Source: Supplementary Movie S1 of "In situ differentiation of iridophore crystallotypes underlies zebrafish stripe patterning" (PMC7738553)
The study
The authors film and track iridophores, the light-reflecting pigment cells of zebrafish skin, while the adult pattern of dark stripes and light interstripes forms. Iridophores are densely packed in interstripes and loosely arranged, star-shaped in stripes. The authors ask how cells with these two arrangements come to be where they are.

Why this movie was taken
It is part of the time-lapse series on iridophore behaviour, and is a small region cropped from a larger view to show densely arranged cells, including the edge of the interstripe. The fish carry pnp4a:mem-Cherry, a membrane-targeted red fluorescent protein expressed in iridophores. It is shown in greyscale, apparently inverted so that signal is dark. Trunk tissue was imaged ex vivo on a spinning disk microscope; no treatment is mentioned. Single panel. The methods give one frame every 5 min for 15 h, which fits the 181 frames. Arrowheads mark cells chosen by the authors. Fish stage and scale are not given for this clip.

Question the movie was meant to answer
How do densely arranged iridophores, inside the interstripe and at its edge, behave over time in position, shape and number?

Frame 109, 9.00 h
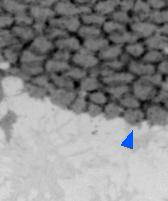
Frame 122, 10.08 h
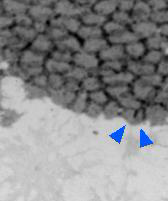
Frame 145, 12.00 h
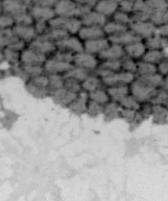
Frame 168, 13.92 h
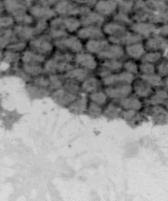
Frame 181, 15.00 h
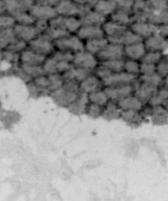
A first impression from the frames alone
A loose iridophore divides in the stripe, and its daughters respread as loose cells. Seen: the armed cell outside the sheet condenses and rounds by about 7.9 h, is two bodies by about 8.1-8.2 h, and these flatten and grow arms again by 8.5 h. They are still two faint, armed bodies near the same place at 11.5-15 h, and a long curved arm extends from that area at the end. Packed daughters in the same movie instead become compact and tile. Inference: after mitosis each cell returns to the arrangement of its territory, so both populations could expand locally without exchange. The authors' arrowheads do not mark this cell.

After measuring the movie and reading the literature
A loose stripe pigment cell divides in place
One faint, star-shaped reflective pigment cell just outside a light stripe of zebrafish skin rounds up, very probably divides, and gives two bodies that spread out again beside each other as loose cells, a behaviour the study already reports and counts.

What cannot be tested comes first: this movie has no nuclear label, arrowheads cover part of the cell from frame 106 to 138, and the cause of daughter shape needs clonal or transplant experiments.

One pale, star-shaped cell lies just outside the dense sheet from the first frame. At about 7.5-7.8 h it pulls in most arms. At 7.8-7.9 h it is a dark ring with a pale centre, as a membrane label looks on a rounded cell. At 8.0-8.2 h there are two lobes with a waist, and by 8.3-8.5 h both are flat and faint.

Peak darkness is 53 against a baseline of 34.5 ± 1.3, with flat background and sheet contrast. The dip between the lobes is 3.3 and 4.0 in frames 98-99, above the maximum of 2.7 in the 36 frames up to the ring stage. That split is shallow: frames 97 and 100 lie within the null, and component counting never separates two bodies. Author-marked divisions in S2 and S3 give the same rise and fall. I take it as a mitosis, about 0.88, with cytokinesis inferred.

By eye, a broad left cell and a thinner right cell with a long curved arm persist to 15 h, and neither joins the sheet. A second loose cell at the left border also condenses and re-arms, but is cut by the frame.

All four other movies opened contain loose divisions, six in all, each marked by the authors. Of four pairs followed late, including this one, three look loose in both daughters. In S2, one daughter ends at the interstripe edge, where the authors' last arrowhead points. Whether it joins the sheet cannot be resolved. The three S4 pairs could not be followed to the end.

The source paper already makes the point. It says loose iridophores proliferate more than dense ones, that daughters of dense cells stay in the interstripe, and, as part of its model, that morphology is retained by cells or their progeny. Supplementary Fig. 1b-e shows stripe-side divisions and Supplementary Fig. 2 counts them. This cell is visible but unmarked in Supplementary Fig. 1a. An earlier paper had measured a roughly tenfold higher division rate for loose cells with the same criterion.

The reader's wider inference, territorial retention without exchange, is the authors' thesis. One division cannot establish it, and the S2 daughter is a caution. The finding is real, ordinary and already reported.

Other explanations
1. Two overlapping cells from the start that contract briefly (about 0.05). For: elongated outline and a strand to the sheet. Against: one ring with a single pale centre in frames 95-96, and no dip above 2.7 in frames 61-96.
2. Rounding without division, the right 'daughter' being the strand to the sheet (about 0.07). For: the right body lies along the strand and the dip is shallow and intermittent. Against: a split appears at frames 98-99 right after the ring stage, with two centres by eye in frames 98-101.
3. A faintly labelled xanthophore rather than an iridophore (about 0.1-0.15, independent of division). For: the cell is faint (about 34 versus 124 grey levels for the sheet), and xanthophores express low pnp4a. Against: it is stellate with moving arms and darker than the broad pale cells at lower left; the authors describe xanthophore-like cells as minimally motile.
4. Focus, drift or exposure artefact (<0.01): background and sheet contrast are flat; the small lasting sharpness step does not follow the event.

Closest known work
Nearest: PMC7738553 (source, opened): same reporter, same time-lapse, same phenomenon, quantified. What is left as new: only that this one unmarked cell is another example.
PMC6161917 (opened, passages): pnp4a:palm-mCherry, 15 h at 5 min; stripe-region iridophores divide about 10-fold more than interstripe ones, scored as rounding up then dividing. The passages read do not describe daughter shape.
PMC4853480 (opened, passages): iridophores at gap margins have loose morphology, proliferate and migrate, and those behind become dense, so shape can change in that setting.
PMC4446668 (opened, passages): summarises Singh et al. 2014, with marginal dense iridophores turning loose, the model the source disputes. Singh et al. 2014 itself was searched for and not found in the open set.

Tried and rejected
Focus, exposure or drift as the cause. Repeated frames: none. Component counting to separate the daughters failed because they touch; reported as against, not as support. The threshold-width profile was replaced by a dip measure with a null, which supports the split in frames 98-99 but not in 97 or 100. The left loose cell, meant as a negative control, itself condensed and was dropped as a negative. The marked S1 divisions could not serve as signature controls because of overlaid arrowheads; S2 and S3 were used. Following the three S4 pairs to the end failed in the crowded network.

